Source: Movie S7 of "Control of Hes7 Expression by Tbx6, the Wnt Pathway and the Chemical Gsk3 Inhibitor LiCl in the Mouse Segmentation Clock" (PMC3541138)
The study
The authors examine how the gene Hes7 is regulated in the presomitic mesoderm (PSM), the tissue from which mouse somites form about every two hours. They use reporter embryos, cell culture assays and chemicals related to the Wnt pathway.

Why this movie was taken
It is one of the drug-treatment recordings. The tail of an E10.5 transgenic mouse embryo carrying a Hes7 promoter luciferase reporter was cut off up to the second somite and cultured at 37°C with luciferin and 100 µM CKI-7, a chemical agent that targets the Wnt pathway. The picture is a single greyscale bioluminescence view; brighter means more light from the reporter, which reports Hes7 promoter activity. There are 91 frames; the printed clock runs from 00:00 to 15:00, read as hours:minutes, so about 10 min per frame. Scale and tissue orientation are not stated. An untreated control was filmed separately and is not shown here.

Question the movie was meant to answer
How does Hes7 promoter activity behave over time, and where in the tail, when CKI-7 is present?

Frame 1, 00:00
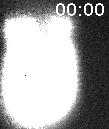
The mouse tail bud and presomitic mesoderm (PSM) house the segmentation clock. From other work, Hes7 protein represses its own promoter after a delay, and because the mRNA and protein are short-lived, each cell cycles in about two hours. Fgf and Wnt signalling, strongest posteriorly, keep PSM cells immature and support Hes7 expression, while Notch helps drive and synchronise it. Phase lags between cells make expression sweep from the tail bud toward the anterior PSM, where the next somite pair forms. CKI-7 inhibits casein kinase 1, which acts at more than one step of the Wnt pathway, so the drug tests whether the promoter's level, rhythm or spatial pattern depends on that input.

At the start, the explant emits strong Hes7 reporter light along nearly its whole length. The rounded end is probably the tail bud, and the two lobes at the other end are probably the left and right paraxial mesoderm flanking the dimmer midline. The display is saturated, so stripes or phase differences could be hidden inside, and the outline may include scattered light. Luciferase made before or soon after drug addition may contribute, so this frame shows abundant reporter but cannot yet reveal rhythm or a CKI-7 effect.

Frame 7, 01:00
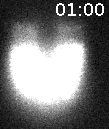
Cells at both ends of the explant are losing Hes7 reporter light, while a broad domain between them stays bright. The two anterior lobes fade first at the outer edge of one side, then both drop quickly from about 00:30 to 00:50, leaving faint blocks ahead of a fairly sharp, roughly paired border. Those cells have probably shut the promoter off as the previous wave ended or as they left the oscillating PSM, with short-lived luciferase then decaying. The midline notch also deepens, consistent with signal concentrated in the paired PSM.

The presumed tail bud dims more gradually from its tip, leaving a dim rim. In a normal cycle, Hes7 repression would turn the posterior off while the more anterior PSM is still on, so this could be half a cycle. Loss of Wnt input under CKI-7, or settling after dissection, could also lower the signal. Only a posterior recovery would separate a clock trough from lasting loss.

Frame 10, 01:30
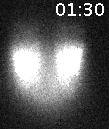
Cells in the tail bud and posterior PSM have now mostly dropped out of the Hes7-on state, leaving one active domain in each of the left and right PSM. The tail-bud bridge joining the two sides thins by 01:10 and falls to moderate light by 01:30. The posterior border retreats far toward the anterior while the anterior border slips back only slightly, so the domain is narrowing rather than travelling forward. This fits the off phase of a clock wave spreading from the tail bud, with Hes7 probably repressing its own promoter and unstable luciferase then decaying. A general decline would also shrink a saturated domain around its brightest cells, so the wave is not proven.

The two sides dim nearly together, as expected if their clocks remain in phase. The midline gap probably reflects axial tissue with little Hes7 expression, its residual glow partly scattered light. The tail bud shows no recovery yet, so a trough and a lasting CKI-7 effect both remain possible.

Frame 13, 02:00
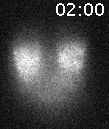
Cells in the paired PSM domains, the last strongly Hes7-on population, are now shutting the promoter off too. Their light falls from full saturation to a grainy, moderate level within 30 minutes, almost in step on the two sides, although one side fades slightly ahead. So fast a loss requires production to drop sharply and existing luciferase to turn over quickly, as expected if accumulated Hes7 is repressing its promoter; CKI-7 lowering the input could add to it. With saturation lifted, each side shows a single broad domain with no second stripe. Its centre stays almost in place, so the domain is fading where it stands, as a wave slowing in the anterior PSM would.

Tail-bud cells also lose about a third of their light over the same interval, but most of that goes early and the decline is levelling by 02:00, leaving a weak midline glow distinct from the paired domains. Its cells are probably near their trough, with some low-level expression remaining. They show no clear rise yet, so a new cycle is still unproven.

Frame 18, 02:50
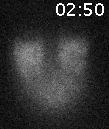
The paired PSM populations are still running down. Most of their loss comes by about 02:30 and slows after that, as expected if promoter output has dropped and leftover luciferase is decaying toward a low baseline. The posterior part of each domain fades most, so its brightest cells now lie slightly nearer the anterior border. This modest forward shift supports a clock wave finishing in the anterior PSM more than the earlier frames did, though uneven decay could also produce it. The axial cleft darkens along with the flanking PSM, supporting the idea that much of its glow was scattered light.

Tail-bud cells behave differently. Their light barely falls, and the weak midline glow becomes centred nearer the tip, where it is steady or slightly brighter. Their decline has therefore stopped, either because promoter activity is restarting at the beginning of a new cycle or because it has settled at a low level under CKI-7. The change is too small to call a second pulse.

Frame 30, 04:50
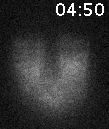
PSM cells have now switched the Hes7 promoter back on, starting a second, weaker cycle. The old anterior domains keep fading to a faint residue, while the tail-bud glow persists and strengthens slightly by about 03:50. Light then extends up both sides as a V by 04:30, and by 04:50 it is strongest in paired PSM domains behind the old ones. This posterior-to-anterior order in tissue that had gone dim is what a clock wave predicts, as Hes7 repression lifts in successively more anterior cells; steady decay cannot explain it. The tail bud's halted decline at 02:50 was therefore probably the start of this cycle.

One side leads slightly in brightness and anterior reach, so left-right coupling looks good but imperfect. CKI-7 has not abolished oscillation by this stage. The new pulse is so far well below the saturated first one. The untreated control tail from the same study also goes dim, near 03:20, before its next wave, so the quiet interval itself need not be a drug effect. That control's new tail-bud pulse outshines its previous one, however, so the very weak tail-bud pulse here may reflect CKI-7 or a difference between explants.

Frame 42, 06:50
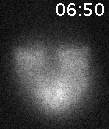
PSM cells are finishing the second Hes7 cycle while tail-bud cells start a third. The paired domains keep brightening until about 06:00, edging anteriorly to a fairly sharp front border, then fade by 06:50. The two sides peak almost together, but the brighter, leading side starts to fade from 06:10 while the other holds to about 06:20, so the left and right clocks run close to phase.

Tail-bud light rises from about 05:30, becomes the brightest region by 06:40 and begins extending up the leading side. Anterior and posterior cells are therefore in opposite phases, as expected if Hes7 repression is returning in front and lifting behind. Tail-bud cells also fire more strongly than in the last cycle, arguing against steady loss of promoter input. The untreated control's tail bud strengthens over the same hours, so recovery from dissection in culture is a likely cause, though adapting to CKI-7 could add to it.

Paired-domain decline recurs after more than four hours, although saturation hides the first peak. The untreated control's first two PSM waves are also widely spaced, about three hours forty minutes, so the long first interval does not by itself show slowing by CKI-7.

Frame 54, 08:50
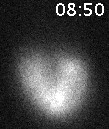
PSM cells are carrying the third Hes7 wave forward from the tail bud, while tail-bud cells stay on behind it. The second-cycle domains fade to a faint residue by about 07:50. New light climbs both sides, resolves into a paired domain first on the leading side around 08:10, and is strong on both by 08:50. The same side leading again suggests a persistent phase or amplitude offset. The new front border lies behind the old one, as expected if anterior cells have left the oscillating PSM, though no somite boundary is visible and the wave may still advance.

The tail bud shows no clear trough, only a plateau and then a rise to local saturation. The phase opposition seen at 06:50 is therefore lost: tail bud and PSM are now high together. Hes7 repression may be incomplete there, or a fourth pulse may be overlapping the third. The strengthening signal argues further against progressive loss of promoter input under CKI-7. The leading domain is already brighter than at its second-cycle peak, nearly three hours earlier. The untreated control's second and third PSM waves are about two hours fifty minutes apart, so this timing does not yet point to a slowed clock.

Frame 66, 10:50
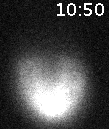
Tail-bud cells are driving a strong fourth Hes7 pulse while the third wave runs down in front of them. The leading PSM domain peaks by about 09:00 and its partner about 30 minutes later; both then fade to moderate light without clearly advancing. Phase opposition has therefore returned, supporting the idea of overlapping pulses at 08:50.

Tail-bud light climbs steeply until about 10:10, then more slowly to about 10:40, and fills the posterior PSM, reaching farther forward on the leading side. The saturated core is only marginally smaller at 10:50, too small a change to call repression, and saturation hides the true peak. Such output under CKI-7 rules out simple progressive loss of promoter activity. Stronger synchrony, adaptation to the drug, recovery in culture or incomplete Hes7 repression could raise it, and tissue compaction could concentrate light.

Peak to peak, the paired domains are about three hours apart on the leading side and about three and a half on the other. The untreated control's intervals are about three hours, so any slowing by CKI-7 is small and could be a difference between explants.

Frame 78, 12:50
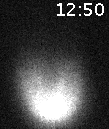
Tail-bud cells pass through a shallow dip and then begin what is probably a fifth Hes7 pulse, while the fourth wave spreads only weakly into the PSM. The saturated core shrinks until about 12:00, as expected when Hes7 repression returns, then widens again by 12:50. Its interior never leaves saturation, so the rhythm shows mainly at the edges. Hes7 repression may be incomplete there, or tail-bud cells may be drifting out of phase so that their average stays high; saturation could also hide a deeper trough.

In front, PSM cells beside the midline on the leading side hold their light until about 11:30 while the other side is already falling, and then fade; the wave slows their decline but gives no real rise. Neither side forms a strong separate paired domain as in the third cycle. Anterior PSM cells dim further as reporter activity becomes confined posteriorly, probably because they leave the oscillating PSM faster than new cells replace them. The core also shifts toward the tip, which could reflect axis extension or drift of the explant. In the untreated control, the fourth wave still lights a distinct PSM domain as the tail bud dims, clearest on one side, so weak propagation here may be a CKI-7 effect, with one explant of each to judge by.

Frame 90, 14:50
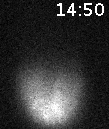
Tail-bud cells complete the fifth Hes7 pulse and then shut down more deeply than in the previous cycle. Their saturated core widens until about 13:20 and holds to roughly 13:50. It then shrinks quickly, and by 14:50 most of it has fallen to grainy, unsaturated light. Such a fast loss requires promoter output to drop and luciferase to turn over, probably because accumulated Hes7 is repressing its promoter in many cells together. This weakens my suggestion that tail-bud repression was incomplete or that its cells were drifting out of phase. Falling viability or luciferin could contribute, and only another rise would exclude them.

Posterior PSM cells brighten only slightly, on the leading side by about 13:00 and on the other by about 13:30, then fade on both sides without forming a separate paired domain, so propagation stays weak. Anterior PSM cells remain nearly silent. Estimated tail-bud peaks, near 10:40 and 13:20, lie a little under three hours apart, though saturation blurs both. The untreated control's tail bud peaks about every three hours at this stage, so this interval gives no sign that CKI-7 slows the clock.

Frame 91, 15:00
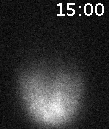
Tail-bud cells are still in the falling phase of the fifth Hes7 cycle. In these last ten minutes their light slips by roughly a tenth, about as fast as just before: the small midline patch that was still near saturation becomes grainier, while the posterior PSM on both sides also dims and the anterior PSM stays near background. This step continues the recent decline, as expected if Hes7 is holding its promoter down while leftover luciferase decays. The recording ends before any trough or sixth rise, so fading viability or luciferin cannot be excluded for this last drop.

Over the 15 hours, Hes7 promoter activity under CKI-7 keeps oscillating. Paired PSM waves are clear through the third cycle; later pulses stay mostly in the tail bud. The later cycles, roughly three hours apart, are longer than the two hours usual in the embryo, but the untreated control also cycles about every three hours in culture. This explant therefore gives no clear sign of a slower clock. The weaker forward spread is a better candidate for a drug effect, because the control still forms paired PSM domains in its late cycles.

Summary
PSM cells run a clock in which, from other work, Hes7 represses its own promoter after a delay, while Fgf, Wnt and Notch signals support expression. Phase lags between cells make activity sweep from the tail bud toward the anterior PSM. Here the explant starts with saturated reporter light (00:00). The tail bud and posterior PSM dim first, leaving paired PSM domains that are fading by 02:00 and low by 02:50. A much weaker second wave climbs both sides from about 03:50 and peaks near 06:00. Tail-bud cells then start a third pulse as the second declines (06:50), and its paired domains peak around 09:00-09:30. The tail bud shows only a plateau, not a trough, before a strong fourth pulse saturates it near 10:40. A fifth peaks near 13:20, and both spread only weakly forward. Tail-bud light falls quickly from about 14:00 and is still declining at 15:00. Anterior PSM cells become nearly silent, so activity ends confined posteriorly. Probably Hes7 repression drives each fall, but Hes7 protein is not seen.

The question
With CKI-7 present, Hes7 promoter activity keeps pulsing through five cycles. The wave order is clearest from 02:50 to 06:00 and again from 06:50 to 09:30, when light starts in the tail bud and then appears in the paired PSM. From 10:50 onward the pulses stay mainly in the tail bud and posterior PSM. The first paired-domain interval is over four hours, blurred by saturation; the next is three to three and a half, and the last two tail-bud peaks are a little under three hours apart. The untreated control filmed for the same study also runs slower than the usual two hours: its first two waves are about 3 h 40 min apart and later ones about three hours. So this explant gives no clear sign that CKI-7 slows the clock. What differs is that the control keeps a readable trough between tail-bud pulses and still forms paired PSM domains late on. With one explant of each, small changes in period cannot be excluded; in other work, 100 µM CKI-7 lengthened the cycle in about half of mouse half-explants [PMC2686089].

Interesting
1. Tail-bud output recovers from the weak second cycle to saturation by about 10:00. The untreated control also recovers from an early dim phase, near 03:20, to strong pulses, so recovery from dissection is the simplest cause. Adaptation to CKI-7, loss of active drug or compaction could add to it. The rise is clear, its cause uncertain. Replenishing or washing out the drug, with a Wnt target such as Axin2 measured alongside, would separate these.

2. The active field retreats toward the tail bud and strong later pulses barely propagate. The control's front border also retreats, so retreat is partly a feature of culture, but its later waves still reach the PSM. PSM cells may mature faster than new ones replace them, or anterior cells may lose the inputs that Hes7 needs. I am confident of the retreat but not of the mechanism. Tracking cells and staining for Tbx6, Mesp2 and Fgf and Wnt targets would test it.

3. The two sides peak nearly together in the second cycle, but one is about 30 minutes ahead in the third. The control also develops a lag between its sides, so this need not be a CKI-7 effect; uneven cutting or tilt could cause it. I am moderately sure of the lag. Unsaturated imaging of many explants with known left and right, with and without CKI-7, would show whether it is consistent.

